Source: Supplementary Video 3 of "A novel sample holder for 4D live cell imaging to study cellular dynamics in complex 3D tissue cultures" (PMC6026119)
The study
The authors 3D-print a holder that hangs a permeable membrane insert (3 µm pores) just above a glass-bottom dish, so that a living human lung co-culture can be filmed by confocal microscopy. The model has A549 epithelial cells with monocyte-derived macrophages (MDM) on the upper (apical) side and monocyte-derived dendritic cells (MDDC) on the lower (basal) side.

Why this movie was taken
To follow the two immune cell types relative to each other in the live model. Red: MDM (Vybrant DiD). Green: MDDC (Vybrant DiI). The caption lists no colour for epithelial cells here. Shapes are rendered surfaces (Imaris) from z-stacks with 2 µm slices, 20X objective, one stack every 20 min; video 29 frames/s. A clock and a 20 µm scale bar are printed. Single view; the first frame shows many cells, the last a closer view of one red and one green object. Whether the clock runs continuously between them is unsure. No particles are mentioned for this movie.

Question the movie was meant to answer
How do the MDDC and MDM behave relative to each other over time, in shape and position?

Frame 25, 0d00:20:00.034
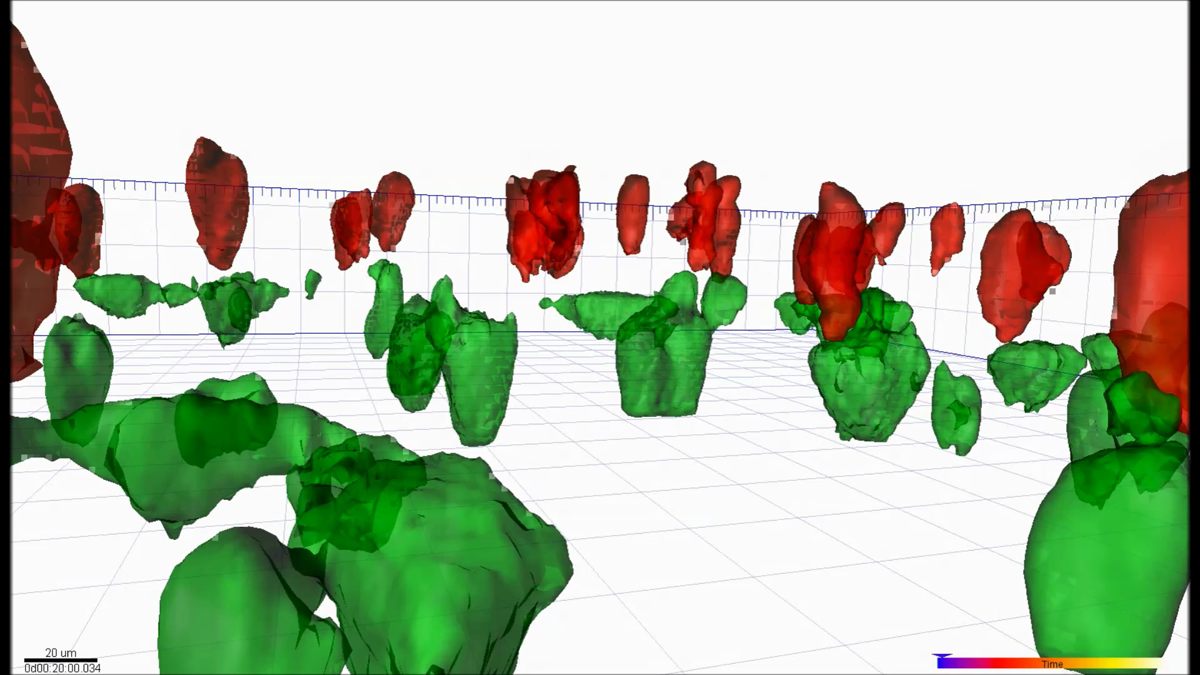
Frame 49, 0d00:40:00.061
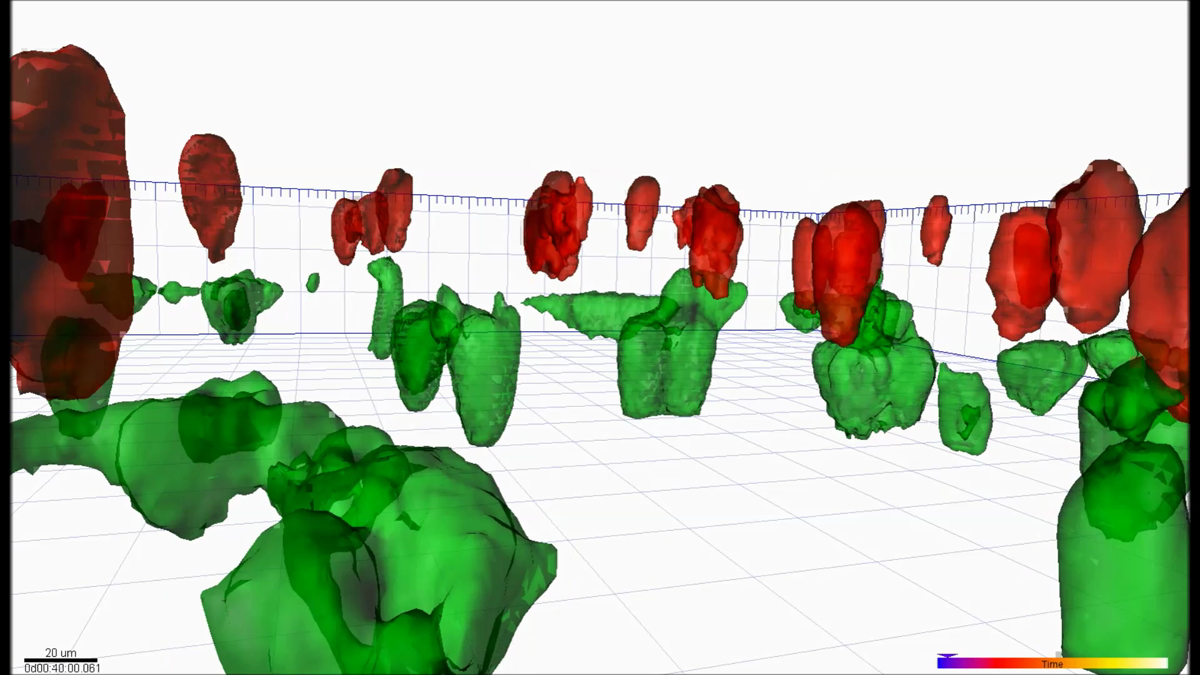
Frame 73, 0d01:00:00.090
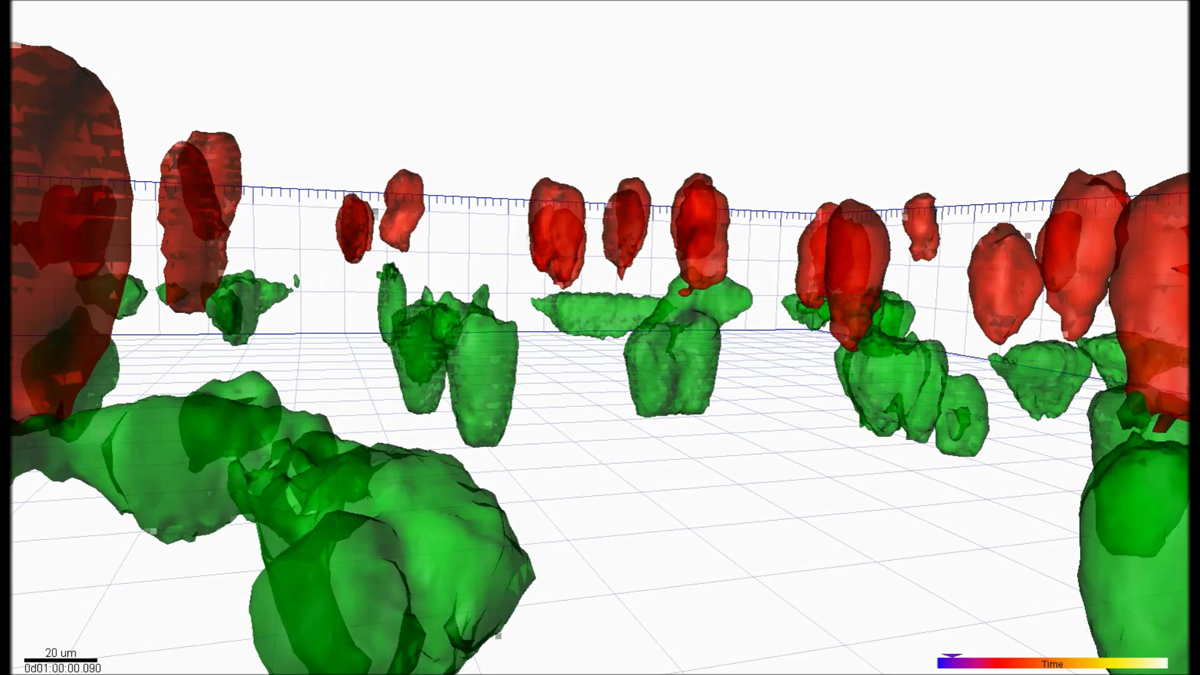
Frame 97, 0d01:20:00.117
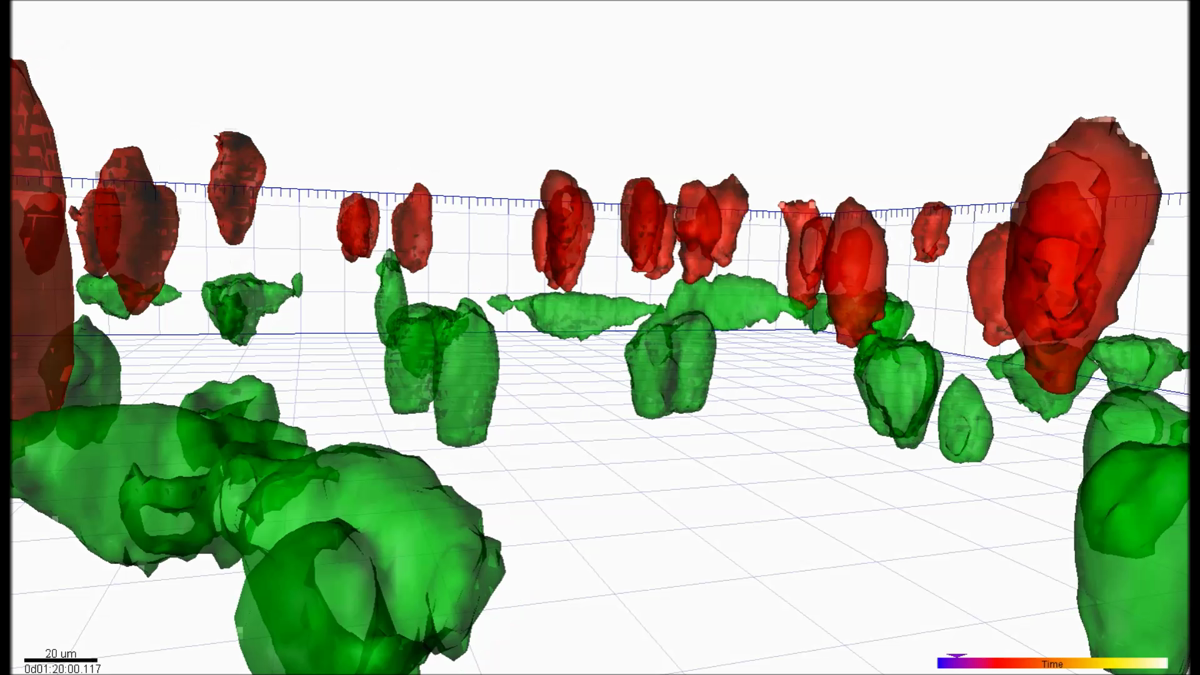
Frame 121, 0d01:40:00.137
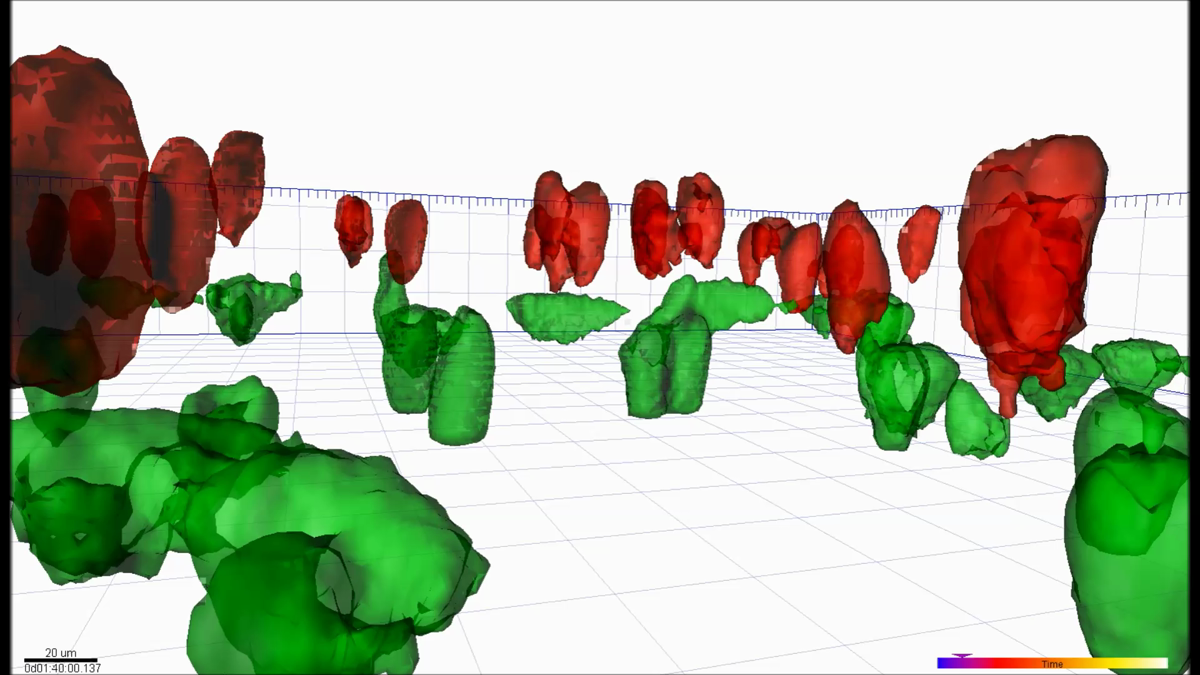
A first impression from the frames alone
Dendritic lobe spreads sideways as the macrophage overlap ends. Seen: a lobe rises by 20 min and overlaps a forked macrophage end at 40 min and a blunt, hooked end at 1 h. At 1 h 20 min the overlap only grazes one lobe, and the dendritic cell now carries a long horizontal process. At 1 h 40 min the macrophage is clear and the process remains. Inference: the dendritic cell may switch from upright to lateral spreading after, or because of, meeting a macrophage, or its spreading may pull the contact apart. There is one pair and 20 min between stacks, so cause and order are unresolved. Membrane contact is also unproven.

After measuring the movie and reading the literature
Dendritic cell's sideways arm may be a neighbour
In one cell pair, a green shape beside a dendritic cell lengthens sideways as a macrophage overlap ends, but it began before the overlap, stays near other macrophages and may be a neighbouring cell, so the movie does not show that macrophage contact makes dendritic cells spread.

The claim rests on one cell pair at six time points. The tests it needs (raw stacks, single-cell labels, many contacts, contact-free dendritic cells) could not be run, so cause and order are untested.

The sideways growth itself is seen. Green to the right of the column reaches x = 746, 748 and 752 px at 20, 40 and 60 min, then 832 (tail included) and 796 px at 80 and 100 min. A macrophage overlaps the lobes at 40 and 60 min, grazes the left tower at 80 min and is clear of it at 100 min.

The story built on this is weaker. The side lobe is not new: at 20 min it is already a rounded blob, separated from the tower by a slit. The cell does not switch from upright to lateral, because the tower top barely moves from 20 to 100 min and the columns remain. The arm is not macrophage-free afterwards: at 100 min other red objects graze or cover it. The early rise is also suspect. Green area over the field jumps 20-31% from 0 to 20 min and whole foreground cells appear at once. That does not explain the 60-80 min step.

Video 2 carries the same clock decimals and recognisable cells, so I infer it is the same recording from other sides: a second view, not a repeat. There a lobe sits beside the column from 20 min, widens at 80 min and persists for hours. At 6 h 40 it looks like a separate body. This favours a neighbouring dendritic cell merged into one surface, at about 50%. It is not proof. The split holds in only 1 of 6 late time points at middle thresholds and in none at the loosest, a macrophage could hide a link, and the lobe rejoins later. The 40 min close-up also treats everything as one surface. So a process of the column cell itself, by ordinary motility, is close behind at about 40%. A neighbouring spindle is lateral from the start and sends out a beaded process at 80 min, but red overlaps it too in projection, so it is no clean control. In mouse trachea dendritic cells extend and retract dendrites over minutes.

The paper figures this pair at 0, 20 and 40 min and reports protrusion, contact of about 40 min and retraction. The later arm is unmentioned and is all that is left over. A causal link with macrophage contact, in either direction, is about 5% likely.

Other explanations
1. The column cell's own process, extending by ordinary motility and not caused by the macrophage: about 40%. For: one surface at 40 min; continuous outline at 80-100 min; joined to the column at most late time points and thresholds. One neighbouring spindle cell is lateral from 0 min and grows a thin beaded process at 80 min. That neighbour is not a clean control: a macrophage overlaps it in projection in Video 2 at 0-40 min. Against: blob split at 20 min and at 6 h 40.
2. Segmentation or signal change alone: about 5%. Strong for 0-20 min, weak for 60-80 min.
3. Contact, or loss of it, causes lateral spreading: about 4%. For: timing, 1 of 1 pair. Against: the blob precedes the overlap, tower height is unchanged, other red objects overlap the arm afterwards. No contact-free comparison was possible.
4. The spreading pulls the contact apart: about 1%. Not separable from coincidence at 20 min sampling.

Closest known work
PMC6026119 (source, opened) is nearest: same pair, protrusion, contact of about 40 min and retraction. Left over: only the lateral arm at 60-100 min, in one pair, of uncertain cell identity.
PMC4366375 (passages opened): in live mouse trachea, dendritic cells extend and retract dendrites over minutes; likened to Langerhans cells with laterally oriented projections. Same: dynamic processes kept under the epithelium. Differs: in vivo, no macrophage-contact test.
PMC2770470 (passages opened): related triple co-culture, macrophages and dendritic cells build processes between epithelial cells. Differs: 16HBE14o- model; no contact time course in the passages read.
PMC8321020 (passages opened): contact inhibition of locomotion in fly macrophages; a lead only, different cells and organism.
PMC5099832 (abstract only): same kind of triple model, particle transfer.
6 searches found no paper on dendritic spreading after macrophage separation; that search is limited.

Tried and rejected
'Clear of macrophages' from one view: rejected, other red objects graze the arm. All growth by segmentation gain: rejected for 60-80 min. Bounding box of the whole green component as arm length: rejected, it includes the left spindle and tail. Proof of a separate cell from late separation: not reached; only 1 of 6 time points splits at thresholds 40 and 60, none at 20. Neighbouring spindle as a macrophage-free control: rejected, red overlaps it in projection. Top view of Video 2 to find the neighbour: too obscured. No 3D camera calibration; views matched by landmarks.

